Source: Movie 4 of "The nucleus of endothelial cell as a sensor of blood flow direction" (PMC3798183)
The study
The authors grow human umbilical vein endothelial cells (HUVECs) on fibronectin-coated glass in microfluidic chambers, expose them to controlled shear flow, and measure cell polarity as the position of the microtubule organizing center (MTOC) relative to the nucleus and the flow direction.

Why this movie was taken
It belongs to tests of the actin-myosin cytoskeleton's role, done on scratch-wounded monolayers with flow perpendicular to the wound. Cells are under a shear stress of 7.2 dyn/cm2 and receive 30 µM blebbistatin, a myosin II inhibitor, for 30 min without a change in shear. In the matching experiment the drug followed 70 min of flow; its timing is not marked in these frames. Single grey channel: GFP-α-tubulin (microtubules); its brightest spot is scored as the MTOC. The nucleus has no separate colour here. Flow runs from top to bottom. Images every 10 min, 18 frames; no clock or scale bar visible. Which side of the wound the cell lies on is not stated for the clip.

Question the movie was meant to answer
Does inhibiting myosin II under flow affect the relative positions of the nucleus and the MTOC, and if so, how?

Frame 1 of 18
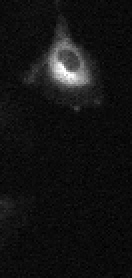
This endothelial cell carries its microtubule organizing center downstream of its nucleus at the start. GFP-α-tubulin is excluded from the nucleus, leaving a dark oval, and is densest in a crescent hugging the nucleus's downstream face, where the MTOC probably lies, although the crescent is too broad here to pick out a single centrosomal spot. The cell body is also polarized: it tapers upstream into a narrow, tail-like process and spreads downstream into a faint, thin, microtubule-poor lamella, with a separate slender arm reaching out to one side. That shape suggests a front facing downstream, but one frame cannot show migration, nor whether flow or the wound edge set this axis.

In other migrating cells, dynein pulling on microtubules helps hold the centrosome near the cell center, while actomyosin flow can push the nucleus rearward; shear adds a drag force and a signal sensed through adhesions and junctions. The nucleus–MTOC axis therefore reflects a balance of forces on two organelles, either of which can move. Blebbistatin blocks myosin II force production, so the test is whether this arrangement persists, collapses or reverses while shear continues. The cell's well-spread, tapered form shows no obvious contractile collapse, but does not reveal whether the drug is present yet.

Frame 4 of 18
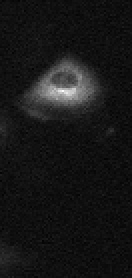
The cell is migrating downstream and its nucleus–MTOC axis travels with it: over about 30 min the nucleus advances by roughly 70% of its own length, mostly in the last two intervals, while the densest GFP-α-tubulin stays against its downstream face at an almost constant distance. The upstream tail is largely withdrawn within the first 10 min, before most of the nuclear advance, and the rear becomes a blunt apex. The side arm merges into a broadening, fan-shaped body. The perinuclear crescent first brightens as the tail comes in, then becomes dimmer and more compact. Microtubules spreading into a wider, flatter cytoplasm would dim it, but the total signal also falls in that step, so focus or illumination probably contributes.

The nucleus also turns from oblique to crosswise, and the crescent shifts to lie almost directly downstream, bringing the axis closer to the flow direction. Faint neighbours move downstream by different amounts, arguing against stage drift alone. Tail retraction usually needs myosin II, so contractility is probably still active, but this does not establish when the drug arrived.

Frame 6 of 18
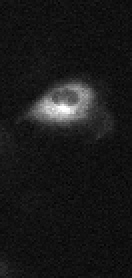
The endothelial cell keeps its MTOC region downstream while it moves with the flow and reshapes into a body drawn out across the flow. Nucleus and dense GFP-α-tubulin advance together at a similar pace in both intervals, and their separation barely changes, so neither organelle is overtaking the other. The rear moves somewhat faster than the front of the dense body, shortening it along the flow and erasing the upstream apex. Perinuclear tubulin brightens, which argues against bleaching as the main cause of the earlier dimming; because the whole cell's signal rises at the same step, focus or illumination explains at least part of it, beyond any thickening of the cytoplasm.

The cell also redirects its protrusion: the faint lamella on one downstream flank withdraws, leaving a tapered process, while a thin, curved lamella appears on the opposite flank and then fades somewhat. The crescent ends more concentrated, cutting a slight notch into the nucleus's downstream outline, perhaps the centrosome pressing on or overlapping it. Continued rear retraction suggests contractility persists, but cannot date the drug.

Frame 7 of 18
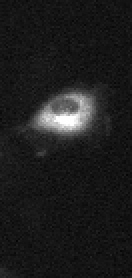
The endothelial cell keeps translocating downstream with its polarity intact: nucleus, dense GFP-α-tubulin and both ends of the cell body advance by about the same distance in these 10 min, roughly a third of the nucleus's length. Their matched movement suggests that the forces positioning nucleus and MTOC remain coupled as the cell migrates, with no sign of the axis shortening or reversing.

Tubulin appears brighter against the nucleus's downstream face, which is now nearly flat where it was notched. The cell body does not shrink in this interval and its total signal rises, so compaction does not explain the brightening; more microtubules may gather around the centrosome, or focus or illumination may have changed. The signal now saturates, so the MTOC itself cannot be located within it. The earlier notch more likely reflected overlapping tubulin than lasting indentation of the nucleus.

The curved flank lamella fades further, while a small tubulin-positive patch appears ahead of the opposite flank, perhaps the tip of a thin new protrusion, though no clear connection to the cell is visible. Nothing here reveals a myosin II inhibition phenotype.

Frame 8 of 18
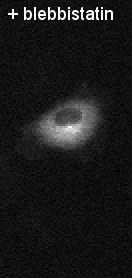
The endothelial cell is now marked as having blebbistatin, about 70 min into the movie, so the rear retraction in earlier frames came before the drug. Polarity persists at this first treated time point: the nucleus keeps moving downstream at its earlier pace, and the densest GFP-α-tubulin stays against its downstream face at a similar distance.

The cell shows no clear relaxation yet. Its front and rear advance by nearly equal amounts. Perinuclear tubulin dims relative to the outer cytoplasm, and a faint, broad lamella appears around the tapered flank process. Both could reflect early release of actomyosin tension letting the cell flatten, but the cell's total signal drops by about a quarter in this one interval, so a focus or illumination change during drug addition is an equally good explanation.

With saturation gone, a compact bright spot, probably the MTOC, appears right beside the nucleus. Because it was hidden before, its closeness cannot be read as movement toward the nucleus. Later positions will show whether the axis depends on myosin II.

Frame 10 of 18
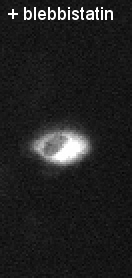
The nucleus–MTOC axis swings well away from the flow direction under blebbistatin, mainly because the nucleus gains on the tubulin-rich region. In the first 10 min the densest GFP-α-tubulin still leads the nucleus downstream. In the next 10 min the nucleus moves about 85% of its own length, more than twice its usual step and about twice as far as the tubulin, partly downstream and partly toward the flank that bore the tapered process. It turns oblique, leaving the dense tubulin beside it and only slightly ahead. The nucleus and tubulin turn together while the long axis of the cell outline tilts the opposite way, so simple whole-cell rotation explains this poorly. With myosin II inhibited, the nucleus is probably held less firmly and drag can displace it, though this coincides with a large shape change and saturation hides the MTOC.

The rear advances faster than the front and the thin margins withdraw, compacting the cell; its tubulin brightens, probably in part as it thickens. Loss of adhesion would fit, since blebbistatin disassembles focal adhesions in fibroblasts [PMC3396643], but adhesions are not labelled here.

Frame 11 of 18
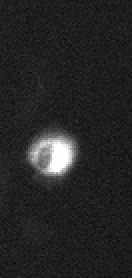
The nucleus keeps gaining on the tubulin-rich region, turning their axis almost fully crosswise to the flow. Over these 10 min the nucleus moves downstream clearly farther than the dense GFP-α-tubulin, which now sits beside it rather than ahead. Both also shift toward the nuclear flank. Downstream polarity is therefore lost but not yet reversed, though saturation still hides the MTOC itself.

The nucleus and its tubulin boundary turn together, bringing the nucleus's long axis nearly parallel to flow. The cell draws in its tubulin-side flank and becomes almost round. A weakly adherent, rounded cell could rotate under shear as a unit, so whole-cell rotation is harder to exclude now than the earlier note suggested; drag on a poorly anchored nucleus remains equally plausible.

The blebbistatin label is gone, consistent with the 30-min exposure ending. If so, the displacement continues into early washout, perhaps because myosin II recovers slowly, or because the rounded shape itself no longer holds the axis.

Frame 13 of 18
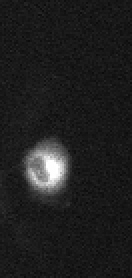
The nucleus–MTOC axis stays close to crosswise and does not yet reverse. The nucleus gains slightly on the dense GFP-α-tubulin in the first 10 min, then the two move downstream at similar rates. The tubulin region stays beside the nucleus with at most a slight upstream bias, within the uncertainty left by saturation. The nucleus itself keeps turning in the same sense, by about 40° and past parallel to flow, so it now lies oblique in the opposite direction from before. Its tubulin-facing side turns with it.

The cell meanwhile lengthens along the flow and narrows across it, with hazy cytoplasm spreading upstream. The saturated tubulin patch shrinks, possibly because the dense microtubules disperse or the cell flattens slightly, although focus or illumination could contribute. The nucleus now has a tubulin band along its outer face and a kidney-like outline, perhaps from overlying microtubules rather than true indentation.

Downstream polarity is not restored in the first 20 min after the label vanished. In fibroblasts the contractile system reassembles within about 15 min of blebbistatin washout [PMC3396643], so persisting inhibition is not the only explanation; the rounded shape may no longer hold the axis. Nuclear drag and whole-cell rotation both remain possible, and the MTOC itself is still hidden by saturation.

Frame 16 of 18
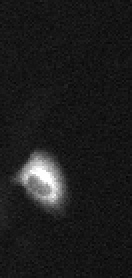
The cell now reverses its nucleus–MTOC axis, and the decisive step comes from the tubulin side. The nucleus pulls slightly ahead in the first 10 min and the two then advance together, leaving the axis still near crosswise. In the last interval the densest GFP-α-tubulin moves back upstream and spreads over the nucleus while the nucleus creeps on downstream, so the tubulin ends diagonally upstream, along the nucleus's upstream-facing side. Rearrangement of microtubules or of the MTOC around the nucleus therefore contributes strongly here, unlike a simple sweeping of the nucleus past a stationary MTOC.

The nucleus ends close against the downstream flank edge, with most cytoplasm upstream. The nucleus, its boundary with the tubulin and the cell outline all turn by about 30° over this half hour, which whole-cell rotation can explain. The axis from nucleus to dense tubulin turns about twice as far, so rotation does not account for all of the reversal.

A pointed process also forms on the nuclear flank, probably a new or tensed attachment. Because the reversal appears about 50 min after the drug label vanished, it cannot be assigned to ongoing myosin II inhibition, and the MTOC itself remains unresolved within the bright band.

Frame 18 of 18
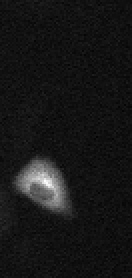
The cell holds its reversed axis to the end, with the nucleus downstream and the tubulin focus upstream. Nucleus and dense GFP-α-tubulin drift downstream by similar small amounts over the two intervals, so neither is now overtaking the other and the forces on them may be near a new balance. As saturation recedes in the last interval, a compact peak, probably the MTOC, appears against the nucleus's upstream face, toward the flank opposite the pointed process. This supports a real reversal of the organelle axis.

The cell also reshapes, becoming more angular without clearly spreading over more area: the pointed process fills into a broad corner, while the tapered process at its downstream end persists. The nearly straight edge between them may be under tension, perhaps from recovered myosin II. Tubulin dims by about a fifth overall in the last interval, so focus or illumination probably contributes alongside any flattening.

Reversed polarity thus persists about 70 min after the drug label vanished. The sequence is compatible with disturbed myosin II letting the nucleus pass the MTOC under flow, but one cell without a matched control cannot separate this from cell rotation or from the slower repolarization that flow can cause by itself.

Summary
In this endothelial cell, nucleus–MTOC polarity reflects how two organelles are held, and both move. From 0 to 80 min the cell migrates downstream with the densest GFP-α-tubulin, probably containing the MTOC, on the nucleus's downstream face; nucleus and tubulin advance equally, including the first 10 min after the blebbistatin label appears at 70 min. Between 80 and 100 min the cell compacts and rounds up and the nucleus moves faster than the tubulin, downstream and sideways, turning the axis crosswise. The label is gone at 100 min. The axis then stays near crosswise until 140 min while the nucleus itself keeps turning. By 150 min the dense tubulin has shifted upstream along the nucleus, completing the reversal. At 170 min a compact peak, probably the MTOC, lies upstream of the nucleus. Weakened myosin II-dependent anchorage, letting drag shift the nucleus, is a likely reading of the first step; microtubule or MTOC rearrangement and some cell rotation contribute to the second.

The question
Partly. After blebbistatin the arrangement goes from MTOC-downstream (frames 1–9) through oblique and crosswise (frames 10–15) to MTOC-upstream (frames 16–18). In the first step both organelles move downstream and the nucleus overtakes the MTOC region; in the second the tubulin peak itself moves back upstream. Eighty minutes of steady polarity followed by an abrupt turn during the labelled exposure associates the change with the drug, suggesting myosin II helps keep the nucleus upstream of the MTOC under flow. The movie cannot prove this: it shows one cell without a matched vehicle or no-flow control, saturation hides the MTOC in key frames, whole-cell rotation may contribute, and full reversal came after the label vanished. Flow alone can also do it: in the paper's drug-free flow movie, at twice the shear, individual cells go from MTOC beside or downstream of the nucleus to upstream within about an hour. In its latrunculin movie a cell likewise has its dense tubulin downstream before the drug and upstream after it, so weakening the actin cytoskeleton by another route gives the same outcome.

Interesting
First, the reversal happens in two steps, and the second comes about 50 min after the label vanished. In fibroblasts the contractile system reassembles within about 15 min of blebbistatin washout [PMC3396643], so recovered contractility might complete the reversal, or the cell may have been tipped into a second stable arrangement. The timing is clear, the cause uncertain. A centrosome and nuclear label, with phospho-myosin light chain staining during longer washout, would test this.

Second, the cell keeps moving downstream as its axis turns, but from 120 to 170 min the nucleus advances at about half, and the dense tubulin at about a third, of their pre-drug pace. MTOC position may not set direction yet may support speed; alternatively, the cell is being pushed passively or is re-adhering. The slowing is fairly sure, its link to polarity weak. Stopping flow after reversal, with adhesion imaging, would separate these.

Third, the cell's tubulin-positive footprint shrinks by roughly a quarter across the blebbistatin period and does not recover, although its outline becomes angular with a straight edge between two processes. Blebbistatin disassembles focal adhesions in fibroblasts [PMC3396643], so weaker adhesion is plausible, but thin lamellae are barely visible in this channel and confidence is low. Paxillin and F-actin reporters and vehicle controls would help.

